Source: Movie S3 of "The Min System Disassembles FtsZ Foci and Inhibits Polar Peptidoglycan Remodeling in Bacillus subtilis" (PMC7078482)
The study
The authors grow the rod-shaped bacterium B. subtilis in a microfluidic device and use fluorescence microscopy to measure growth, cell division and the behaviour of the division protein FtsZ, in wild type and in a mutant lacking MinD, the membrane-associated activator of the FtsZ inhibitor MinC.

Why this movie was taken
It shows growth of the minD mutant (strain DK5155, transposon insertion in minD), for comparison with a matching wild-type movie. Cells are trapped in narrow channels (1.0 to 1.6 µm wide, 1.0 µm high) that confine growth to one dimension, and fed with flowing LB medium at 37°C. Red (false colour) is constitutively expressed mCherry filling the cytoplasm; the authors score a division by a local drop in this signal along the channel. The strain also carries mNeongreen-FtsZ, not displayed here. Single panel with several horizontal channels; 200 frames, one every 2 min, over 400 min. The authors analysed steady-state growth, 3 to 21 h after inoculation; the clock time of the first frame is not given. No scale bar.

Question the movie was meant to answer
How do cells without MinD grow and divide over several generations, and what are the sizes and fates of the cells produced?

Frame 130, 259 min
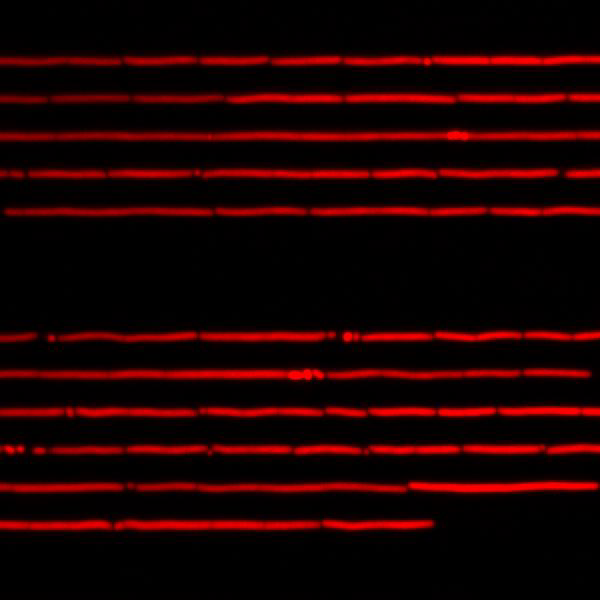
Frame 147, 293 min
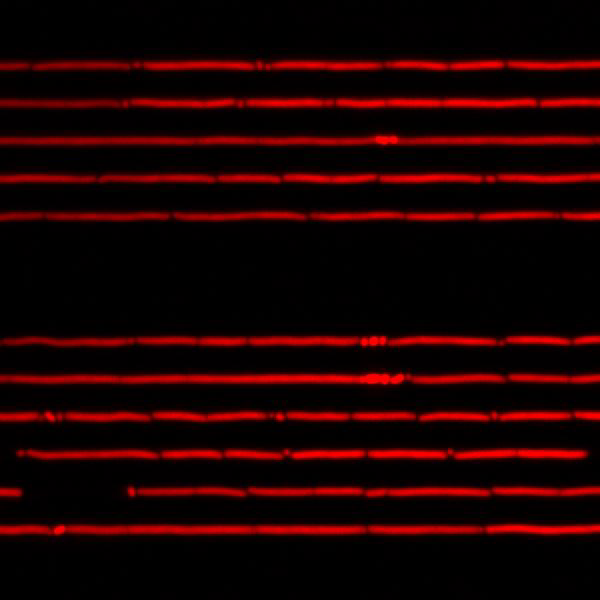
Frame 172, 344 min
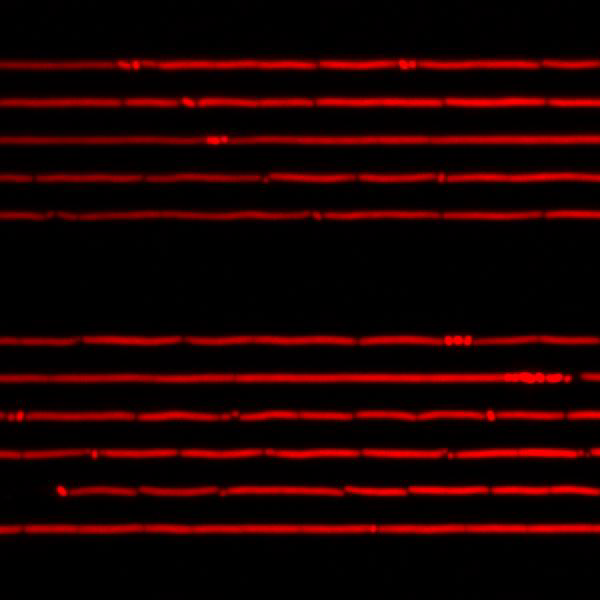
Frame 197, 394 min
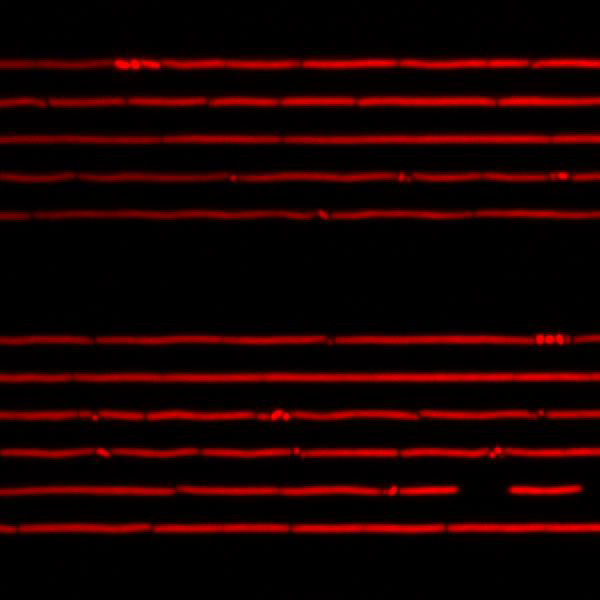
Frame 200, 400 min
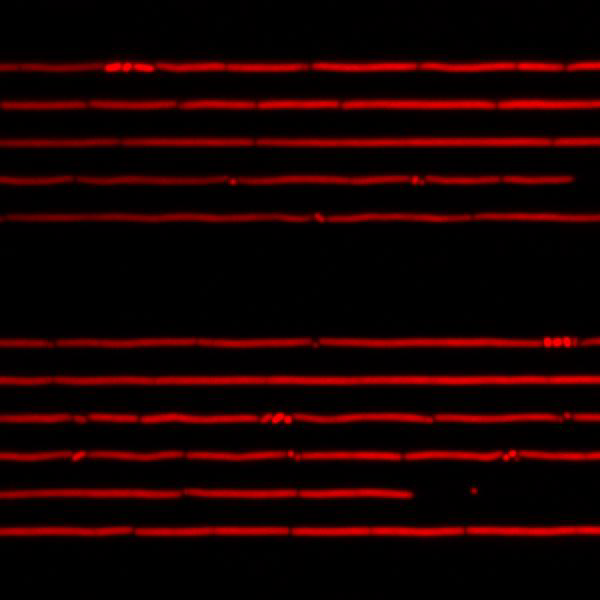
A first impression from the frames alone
One file changes from short wavy rods to a long straight stripe with almost no mCherry breaks. Frames: around 60 min this file holds short, slightly wavy rods with frequent breaks. From about 285 min the stretch inside the cluster shows few or no clear breaks, and by 376-400 min almost the whole visible file is a smooth stripe. The notes only say the cluster left. Because this is the same channel, channel width alone does not explain the change. Neighbouring files keep dividing visibly. Knowledge: growing B. subtilis can mix heritable chaining and separated (SigD-controlled) states. Inference: the file may have become a chain with closed, unsplit septa. The alternative is a true filament blocked in medial division.

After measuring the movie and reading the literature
One bacterial row loses its visible gaps
In 1 of 11 channels of bacteria lacking MinD, an ordinary row with visible gaps became a nearly gap-free straight row while growth and the number of FtsZ division rings stayed close to normal; whether its cells are joined daughters or undivided long cells was not tested.

The test that would decide chain against filament, a membrane stain in these frames, does not exist, and two substitutes failed: notch tracking gave no output, and the mCherry step across notches did not work even in a file with visible breaks. What follows is a confirmed appearance with an inferred cause.

B. subtilis builds a flat septum and splits it later, so a gap in cytoplasmic dye reports splitting; the paper says so and uses a 20% drop. In the second file below the gap, length per 20% break rises from about 90 to 568 px and median notch depth falls from 0.27 to 0.10. It is the only one of 11 files to go from ordinary to above 400 px; file 2 is as smooth but started so, and file 10 changes mildly. Neighbours in the same frames keep breaks. The change starts near frame 86, left of the minicell cluster (156 to 3891 px by frame 130), while the right side goes from 88 to 153, although its notches also get shallower. By eye, the kymograph shows the stripe spreading from a few cells there.

Movie S4 is the same field with FtsZ. Foci are 35-40 px apart, slightly sparser at the end, and doubling stays at 36 min, so growth arrest and FtsZ loss are excluded. FtsZ spacing does not settle the cause, because minD rings persist without division. Pairs of foci flank 25% of late notch observations against 7% of random sites, as expected if a ring is shared across a closed septum. Against this, the fraction was 43% earlier, notches themselves became sparser (45 to 71 px), and in file 2 pairs are 13% against 8%. Delayed division, known in this mutant, is therefore a serious rival, and a mechanical effect of straight alignment is not excluded.

In wild type, 1 of 12 files (file 8) becomes smoother, about twofold, and returns, with shallow notches retained and FtsZ foci somewhat sparser (59 against 51 px); two others start smooth and break up. This suggests that separation can change in a fixed channel, but it is one file and a weaker effect.

Switching of motility and biofilm genes is known in microfluidic B. subtilis (the nearest other paper opened). SigD, heredity and mutation are untested here. I judge joined daughters about 0.5 likely. The practical point holds whatever the cause: in this file only about 1 in 8 detectable notches passes the 20% criterion late on, against 3 in 5 in its neighbour. A membrane dye with a hag or lytF reporter would decide.

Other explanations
1) True filamentation / delayed medial division (about 0.25 as main cause; likely contributes). For: notches sparser, FtsZ pairs fewer, file 2 pairs near chance; the paper reports very long minD cells dividing late at several sites (Fig. 6). Against: shallow notches and some pairs remain; WT, with intact Min, shows a milder version.
2) Mechanical (about 0.2): straight, tightly aligned cells give shallower notches, or a minicell plug loads the file. For: depth and wobble fall together; smooth files 2, 6 and 10 each carried a minicell cluster at some time; FtsZ and growth would be unchanged. Against: the left end is open; file 6 became less broken (340 px) while wobble was still 0.50; file 5 has a cluster and stays near 72-101 px; WT file 8 shows no cluster.
3) Focus, bleaching, saturation (about 0.05). Against: neighbours and, at first, the other side of the same channel differ. Channel-specific focus not measured.
4) Growth arrest or loss of FtsZ: excluded.
5) A new mutant lineage: not excluded for file 6; reversal was seen only in 1 WT file.

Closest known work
PMC7078482 (source, opened): same movies; septation before indentation and long minD cells. No sustained smooth file described in the parts read.
PMC6123443 (Kampf 2018, opened at passages; nearest other paper opened): WT with hag deleted, LB, 37 C, microfluidic chamber; single cells switch hag and tapA reporters on and off; it names SigD-dependent genes for motility and chain separation. Same: spontaneous switching in growing cells. Differs: reporters rather than cell boundaries, no minD mutant, no FtsZ.
PMC6282208, PMC13277317 (abstracts only): motility/biofilm choice; chained against separated states.
From memory, not retrieved: Kearns and Losick 2005; Norman et al. 2013 on heritable chaining in microchannels, probably closer than anything opened.
What is left as new: one documented minD file losing its deep breaks with FtsZ visible, and one WT file doing so mildly and reversing; no new mechanism.

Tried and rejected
Notch tracking for depth against age and for lineage: no output, not completed. mCherry step across notches: failed its control in file 8. FtsZ pairs at notches: supports closed septa in file 6 but hardly in file 2. Slow growth as cause: rejected, since files 3 and 4 slowed (0.63, 0.52/h) yet kept breaks. Loss of FtsZ: rejected. S6 cannot test switching.

